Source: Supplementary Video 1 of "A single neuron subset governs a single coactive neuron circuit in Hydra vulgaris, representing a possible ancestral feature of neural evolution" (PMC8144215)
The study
The authors make transgenic Hydra (strain AEP) that express the calcium indicator GCaMP6s in neurons defined by one neuropeptide gene, Hym-176A, or one of its paralogs, and film them to learn what each neuron subset does.

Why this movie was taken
It is the overview of the Hym-176A::GCaMP line, in which the labelled neurons are those of the peduncle (foot region). GCaMP is brighter when calcium rises; the signal is shown in grey on a dark background, in a single panel. The untreated animal is held between two glass slides 0.1 mm apart and is free to move, under a fluorescence dissecting microscope. Recording was at 30 ms per frame and the movie plays at 4 x real time. No clock or scale bar is visible in the first and last frames. The paper does not say which outlines in this view belong to which part of the animal.

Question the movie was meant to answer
When and where do the labelled neurons change in brightness, how do different cells compare in time, and how, if at all, does this relate to the animal's movement?

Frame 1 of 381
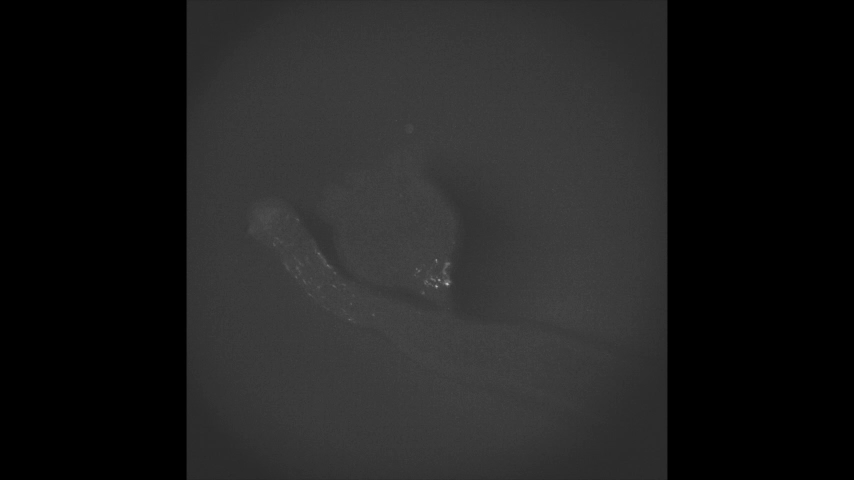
Hydra's body is a two-layered tube of epitheliomuscular cells: ectodermal muscle processes run lengthwise and shorten the animal, while endodermal ones run around it and narrow it. Diffuse nerve nets, rather than a brain, coordinate them. The labelled Hym-176A neurons belong to the peduncle, the stalk just above the adhesive basal disc. In other work, Hym-176 peptide triggers contraction of peduncle ectodermal muscle, and neurons of the contraction-burst circuit fire together as the body shortens. Here GCaMP6s tests whether these cells fire singly or as one population, and whether their calcium rises accompany movement.

At the start, the tubular body is long and gently bent, so its muscle is not strongly shortened. Scattered, faint neurons line the stretch behind its rounded, unlabelled end; this is probably the peduncle, with the basal disc at the tip. A second group, compact and brighter, sits at the narrowed edge of the adjoining rounded body. That body could be a bud forming its own foot, though a second animal or an overlapping fold is possible. The stronger signal there may reflect higher calcium, more reporter or tighter cell packing. One frame cannot separate these, so it gives only a baseline for the two groups.

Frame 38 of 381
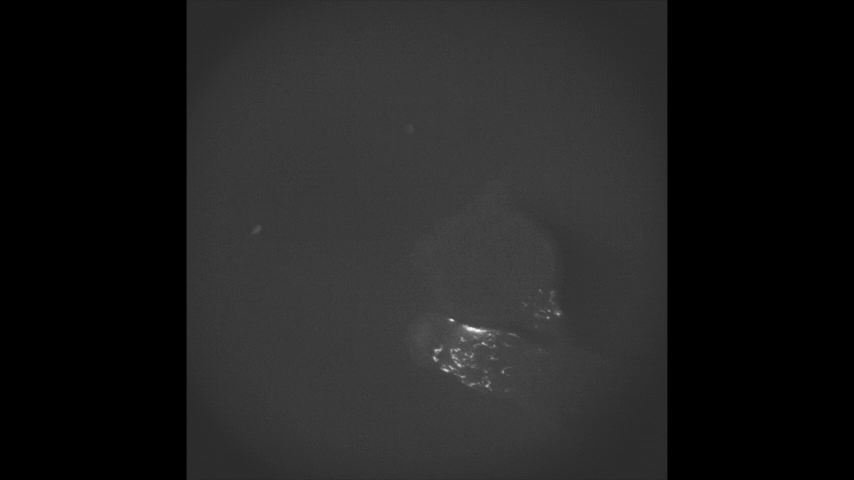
The peduncle neurons switch on together, and the foot contracts just after. They are faint and the animal is still through frame 9. In frame 10 cells along the whole stalk are bright at once, with more than half of the full rise reached while the foot has moved only slightly. The fast pull-in follows over the next few frames, so most of the calcium rise precedes most of the shortening, as expected if these neurons help trigger ectodermal muscle.

The stalk then shortens and widens and its lengthwise neurites crumple. Calcium peaks within about ten frames and fades by roughly a third by frame 37, while shortening slows almost to a stop. In frame 38 the whole group jumps again: a second pulse, as in the volleys of peduncle spikes that make up contraction bursts in other work (PMC8324302). The basal disc travels toward the body, so it was not firmly anchored.

The rounded body is carried along, which supports an attached bud. Its neurons keep their own time: they fade through the parent's first pulse, rise together at frames 17-20, then fade again. The bud's foot circuit is therefore active, but does not follow the parent's.

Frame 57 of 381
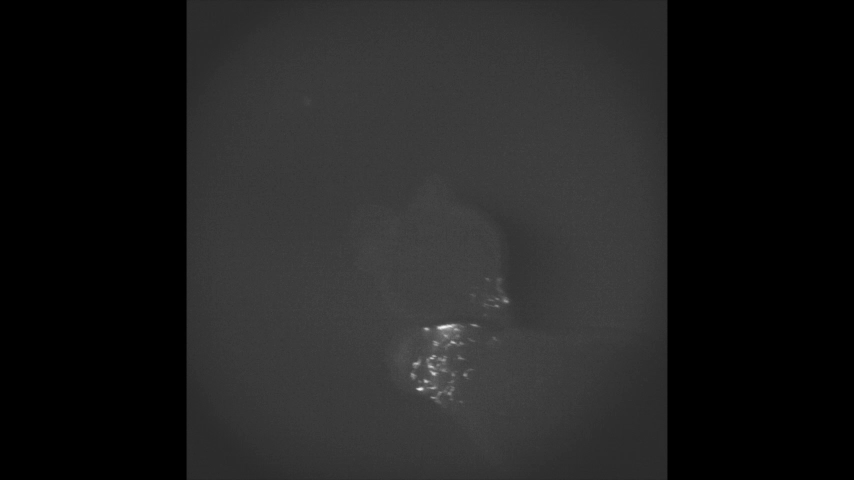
The second pulse of the burst drives the strongest shortening so far. After its jump at frame 38, shared calcium crests within a few frames and fades by about a third by frame 56. Shortening follows the same course: it speeds up right after the pulse and tapers as calcium falls. The stalk loses roughly a quarter of its length and widens by about a fifth, its neurons crowding lengthwise and spreading across, as ectodermal muscle acting on a fluid-filled tube would produce. All labelled cells rise and fade together, with no wave from one end to the other.

In frame 57 the group brightens again, starting a third pulse after a shorter gap than the one before. GCaMP6s decays slowly, so calcium does not return to rest between pulses, but the pulses themselves are resolved.

The disc keeps retreating toward the body. The later shift of the whole view is recentring and not locomotion. The presumed bud is towed along, and its neurons make a smaller rise of their own at about frame 41, a few frames after the parent's pulse, then fade. They do not brighten at the third pulse.

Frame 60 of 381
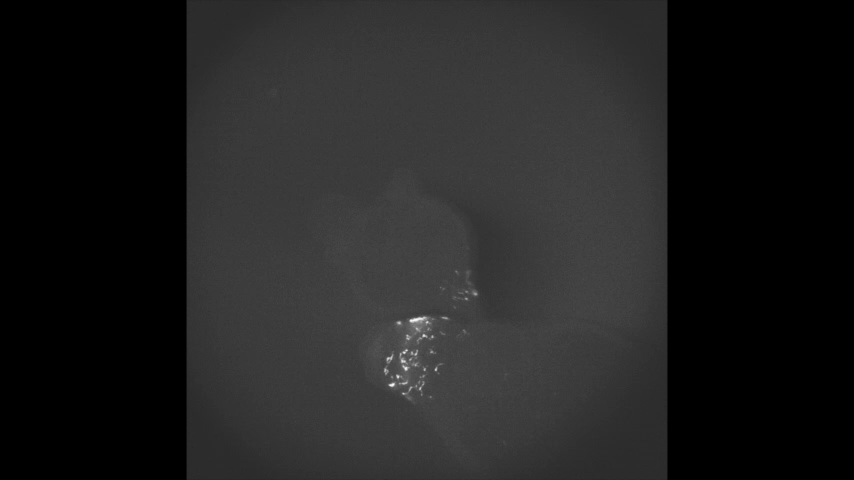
The third pulse climbs to its crest and the stalk contracts again. Labelled cells from the basal-disc side to the upper edge brighten together, and none leads. The stalk, which had almost stopped shortening just before this pulse, loses about 5% of its length and widens by a few percent. A fresh pulse restarting a stalled contraction is what repeated drive to the ectodermal muscle would look like.

Most of the apparent displacement is the view being recentred, and the steadier view also sharpens the cells. The rise is nevertheless a calcium event, because the bud's neurons, moving with the same view, do not brighten. The clearer view shows short, kinked neurites among the cell bodies, which fits a nerve net folded by the shortened body wall. Such a net could help keep the cells in step; peduncle neurons are joined by gap junctions in other work (PMC3882753), although contacts are not resolved here.

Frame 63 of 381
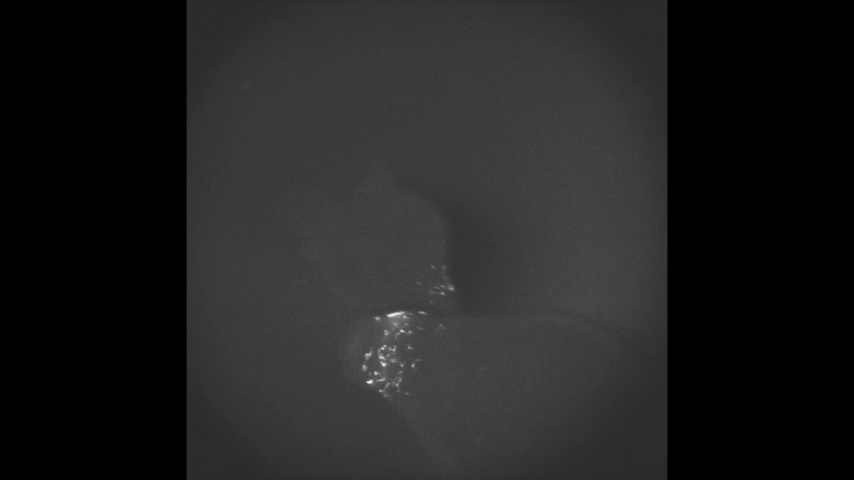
The third pulse has passed its crest, and shared calcium begins to fade while the contraction slows. The same cells stay bright, from those beside the basal disc to those nearest the body column, but the group dims together by just under a tenth. None switches off or flares alone. The bud's neurons, which share the same blur, also dim slightly, so part of this small drop could be image quality.

Most of the displacement is recentring. Beneath it the stalk shortens by about another 3%, less than in the previous few frames, and widens slightly. The ectodermal muscle is probably still pulling on the tail of the pulse, at a decreasing rate.

The presumed bud moves along with the stalk and its neurons show no pulse here.

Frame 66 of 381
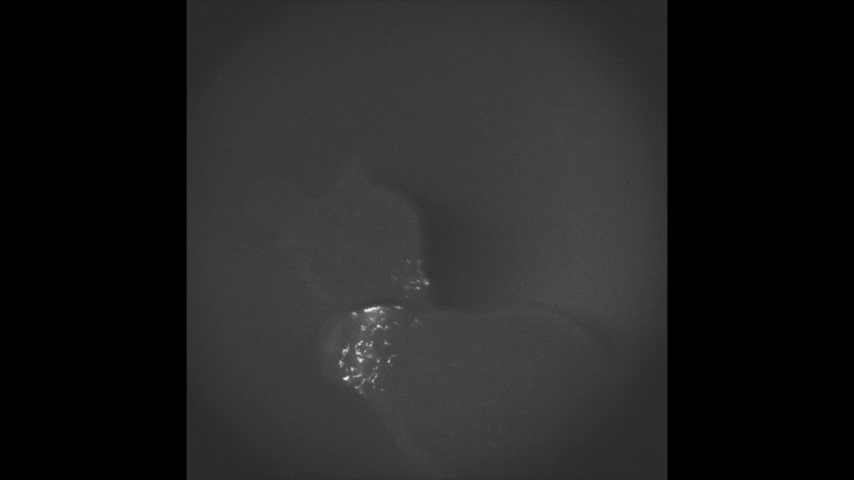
The peduncle network is between pulses: its shared calcium drifts down by a few percent while the stalk's contraction slows further. The same cells remain bright from the basal-disc side to the body column, with none dropping out or flaring. Most of the displacement is still recentring. Beyond it, the stalk shortens by about 2% and spreads as much across its width. That fits muscle tension waning as the pulse fades, though a slight tilt of the animal could look the same.

The presumed bud's neurons show no rise in these frames. They sit where it narrows to meet the parent, and its far side carries faint blunt projections that are probably tentacles. A head opposite a neuron-marked foot would make this a late bud, old enough to have its own foot circuit. That agrees with the pulses its neurons have already made out of step with the parent.

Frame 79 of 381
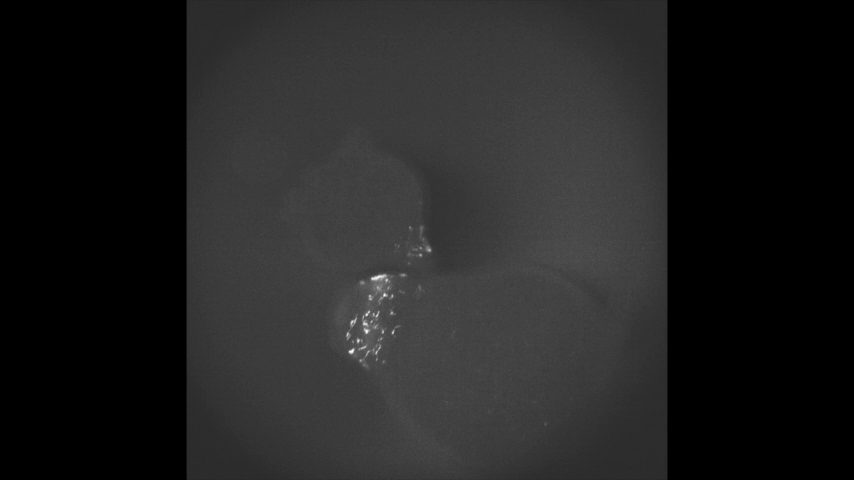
A fourth shared pulse passes through the peduncle network and gives the contraction another, smaller push. Calcium drifts down until frame 72, then jumps by about two fifths in frames 73-75 across the whole labelled group, with no visible leader. Shortening had almost stopped; it resumes with this pulse, taking about 3% of the stalk's length and spreading the cells a little further across its width. Each push is now smaller than the last, probably because the muscle is near its shortest length. The large late displacement of the whole animal is recentring.

The presumed bud's neurons pulse at almost the same moment, nearly doubling at frames 73-75. This is the first time the two foot circuits rise within about a frame of each other. The bud could have been recruited, but its earlier pulses came seven and about three frames after the parent's and it skipped the third, so a chance coincidence of two separate rhythms is as likely.

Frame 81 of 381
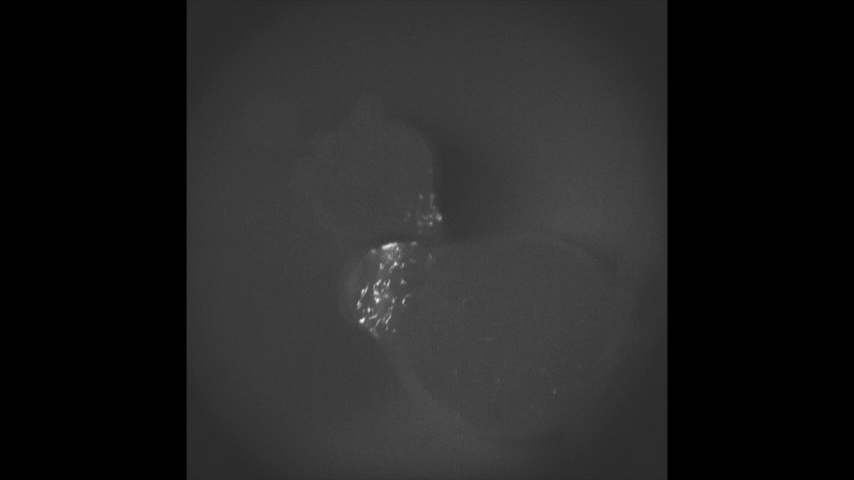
The peduncle network is on the falling side of its latest pulse across this very brief interval, with the stalk muscle still near its shortest length. The same cells stay bright from the basal-disc side to the edge beside the bud, and none drops out or flares. They streak together and then sharpen as the view is recentred, so much of the passing dimming is motion blur. The labelled cells keep their spacing, with no clear further shortening. That fits muscle holding tension on the tail of a pulse.

The presumed bud's neurons fade too, as expected after the pulse they have just made, though blur contributes.

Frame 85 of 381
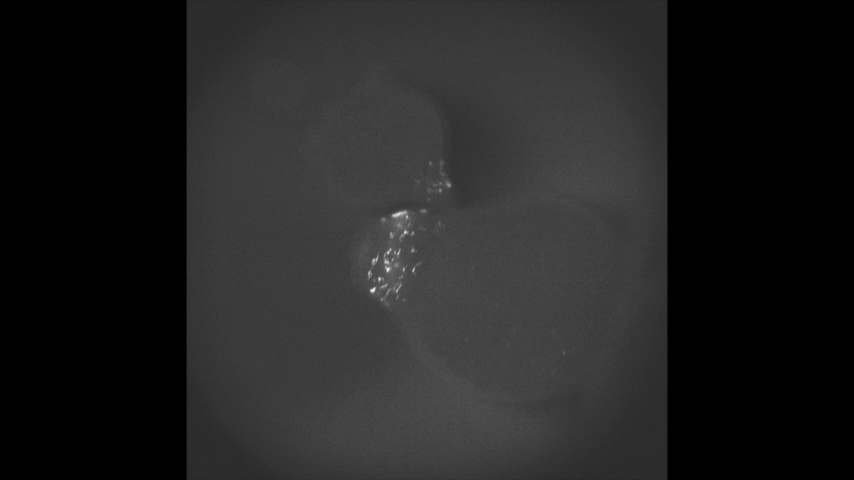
The peduncle network is between pulses, its shared calcium falling slowly, and the stalk remains contracted with little further shortening. The same cells are bright from the basal-disc side to the edge beside the bud and keep their relative positions, with no new pulse or wave among them. Their neurites sharpen and soften together with the view's stepwise motion, so that flicker is not a calcium event.

Most of the displacement is recentring. The faint specks lie within the outline of the body column, so they may belong to the animal. The stalk and bud lag slightly behind them, mainly across the stalk's axis. Lengthwise ectodermal shortening would not produce that pattern; a small slide, roll or turn of the animal between the slides probably would.

The bud's neurons also fade after their own pulse.

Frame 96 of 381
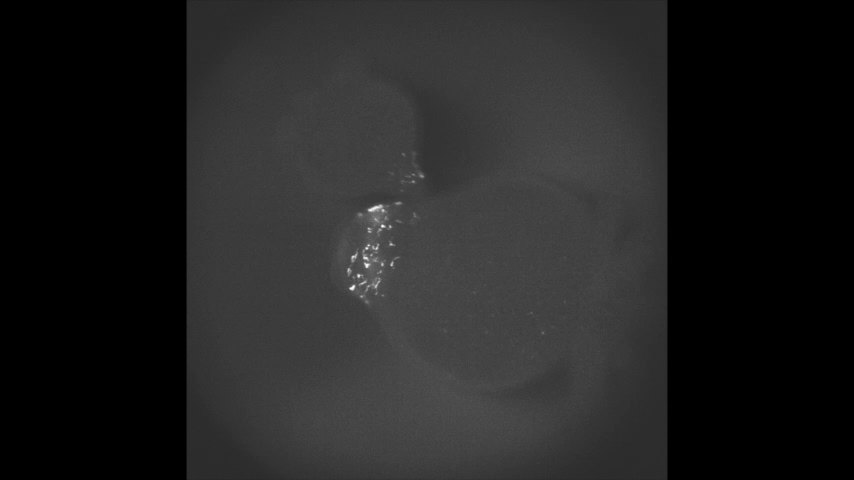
A fifth shared pulse arises in the peduncle network while the contracted animal slowly turns. Stalk calcium drifts down until frame 92, then jumps by about a third from frame 93, in all visible cells together. The mechanical answer is now slight: the stalk shortens by only a percent or two, as expected of muscle already near its shortest length.

The stalk and bud swing through a few degrees, and the body column a little more, toward the bud's side, even while the stalk hardly moves. A gentle bend from uneven ectodermal tension, or the tube settling between the slides, is probable; a turned slide alone would not give the extra swing. The faint specks within the body outline turn with it. The turning is already under way before the pulse, so nothing links the two.

The bud's neurons fade steadily through the parent's pulse. This again separates its rhythm from the parent's.

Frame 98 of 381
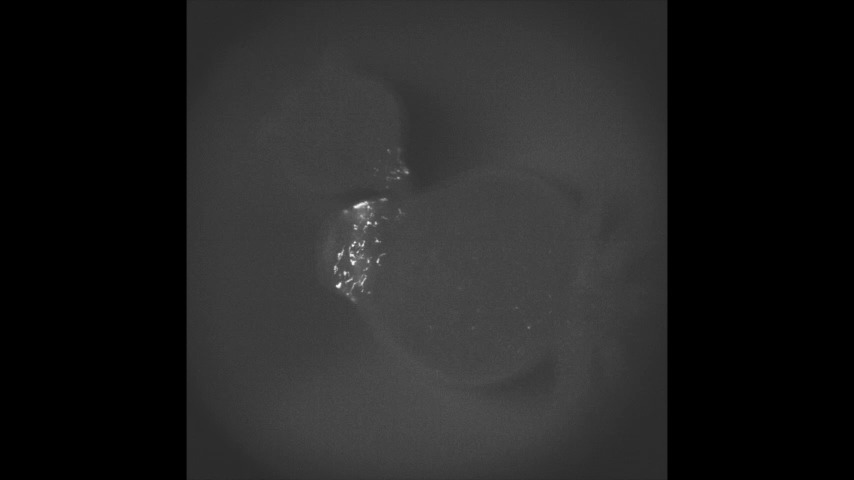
The peduncle network is just past the crest of its fifth pulse while the stalk muscle remains contracted. The same cells are bright from the basal-disc side to the edge beside the bud, with their spacing nearly unchanged and no dropout, flare or wave among them.

Almost all the displacement is shared by stalk, bud and body column, so it is mainly recentring. On top of it, the specks within the body column rise slightly more than the stalk cells, continuing the slow turn toward the bud's side by about a degree at most. Residual uneven tension in the body wall, or the tube settling between the slides, could do this, and a small rotation of the whole animal is equally possible. No calcium change marks the turn, and the bud's neurons are dim, near the end of their own decay.

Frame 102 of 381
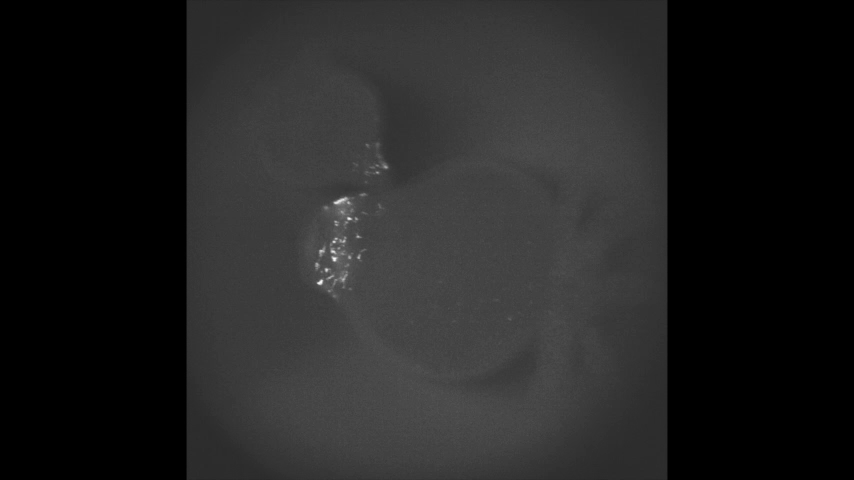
The parent's peduncle network fades slowly from its last pulse while the bud's neurons begin a new one. The stalk cells dim together by several percent at nearly unchanged spacing. In frame 102 the bud's cells brighten together by more than half, with no rise in the parent, so its foot circuit is firing on its own. In other work, late buds likewise begin to contract independently of the parent as their own peduncle circuit matures (PMC13690700).

The stalk, bud and body column shift together, mainly through recentring. The slow turn toward the bud's side also continues, by roughly one to two degrees, and the bud takes part in it. That pattern favours a small rotation of the whole animal over a bend confined to the body column.

Faint radiating bands at the body's far end are probably the parent's tentacles. If so, the nearly round mass between them and the foot is the whole contracted column, and shortening extends well beyond the labelled cells. Other circuits probably contract that region.

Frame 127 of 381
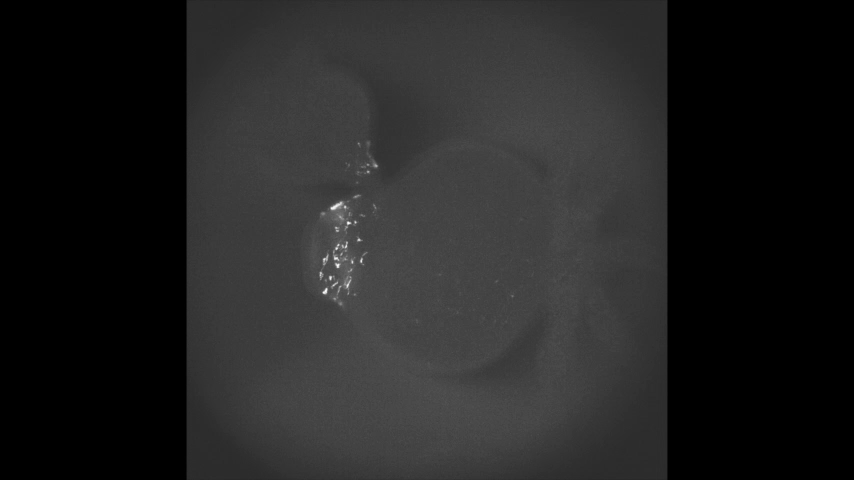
Two more shared pulses pass through the peduncle network, beginning at frames 110 and 127, while the contracted animal turns as one unit. Each lifts all visible stalk cells by about a quarter, and between them calcium sags by about as much. Neither moves the stalk much: its length holds to within a few percent, as expected near full shortening. The pulses probably maintain tension more than they add shortening.

The bud's neurons run out of step. They crest at about frame 106 and fade by half, straight through the parent's pulse at 110. They may rise again at frame 127, together with the parent's.

The turn builds gradually to six or seven degrees, without a step at the pulse. Stalk cells, bud neurons and the specks in the body column all swing by nearly the same amount, which strengthens the whole-animal rotation reading. A free basal disc would allow it; uneven muscle tension, flow or drift between the slides could supply the torque. Beneath the turn, the column's specks draw a few percent closer to the stalk while the column broadens slightly, so its ectodermal muscle is probably still shortening it, though tilt could contribute.

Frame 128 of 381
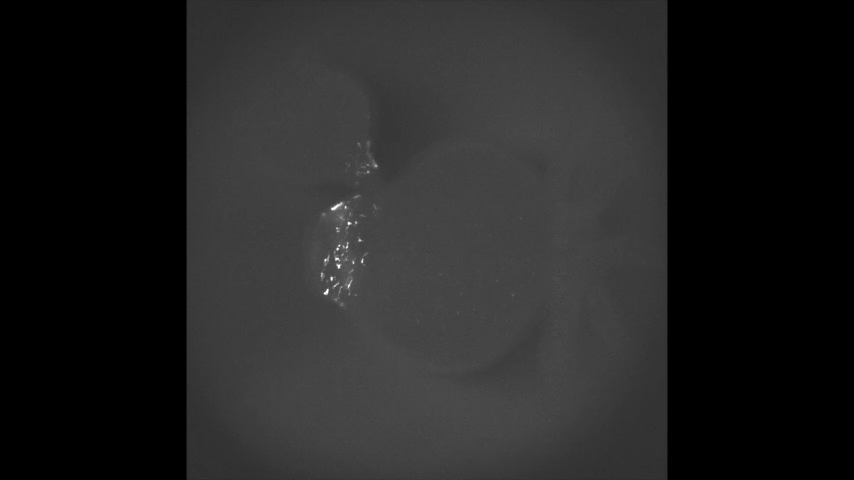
The peduncle network is at the start of a fresh pulse, and the contracted stalk does not visibly change over this single-frame step. The same cells are bright from the basal-disc side to the edge beside the bud, at the same spacing, and none drops out, flares or leads the others. The fainter cells, the body column's specks and its outline soften, but this comes with a smoothing of the whole image, so it is not a fall in calcium.

The slow turn toward the bud's side probably continues by a fraction of a degree, close to the measurement limit. The same smoothing hides whether the bud's neurons, which looked brighter in the frame before, have truly risen.

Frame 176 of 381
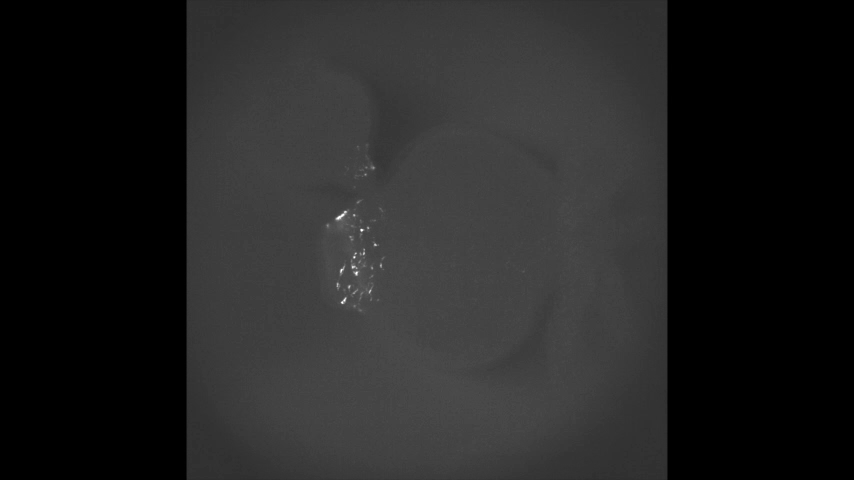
The peduncle starts to relax between pulses. Two more shared pulses, at about frames 148 and 165, brighten all visible stalk cells together, with no leading cell. As calcium sags before each, the stalk lengthens; after each pulse that lengthening almost stops for several frames and then builds again. The labelled group ends about 15% longer at an almost unchanged width. Sparse pulses therefore seem to brake the relaxation: each probably renews ectodermal tension, which then decays with the signal.

The bud's neurons pulse once, at about frame 152, four frames after the parent's first pulse, and fade through the second. Their rhythm remains their own.

The contracted animal keeps turning, steadily and by a further nine degrees or so. The lower stalk cells and a speck in the column swing by similar angles, so stalk and column turn together. They pivot near the bud's attachment, where the bud's neurons barely move. The bud's rounded body seems to turn less and the notch between it and the column narrows. Drag on the bud between the slides, or a soft hinge at its base, could explain this.

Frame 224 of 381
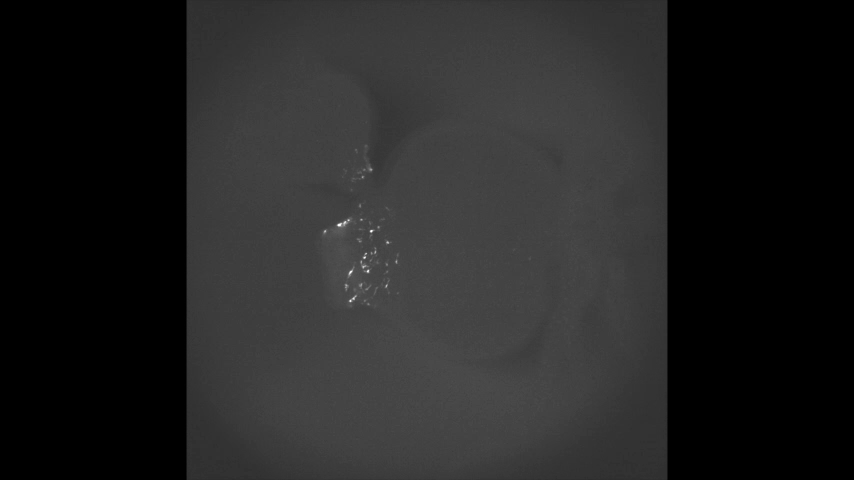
The peduncle relaxes further lengthwise between two more shared pulses, at about frames 186 and 212. From the basal-disc corner to the cells nearest the body column, the labelled group lengthens by about a quarter and narrows by about 5%. The lengthening is not smooth: it nearly stops after the pulse at 186, resumes as calcium sags, and stalls again around the pulse at 212. Ectodermal muscle that regains tension with each pulse and loses it between them would do this, perhaps with endodermal circular muscle helping the lengthening. The disc end barely moves, so the stalk cells shift toward the column and the strip beside the disc, which has few labelled cells, widens. A roll or tilt of the foot could mimic part of this, but not its timing with the pulses.

The troughs between pulses are deeper than before, because the gaps have grown longer. All visible stalk cells rise together at each pulse. The bud's neurons pulse at about frames 180 and 212. The second nearly coincides with the parent's and the first precedes one by several frames, so no fixed order appears.

Stalk and column also turn another four or five degrees about the bud's attachment.

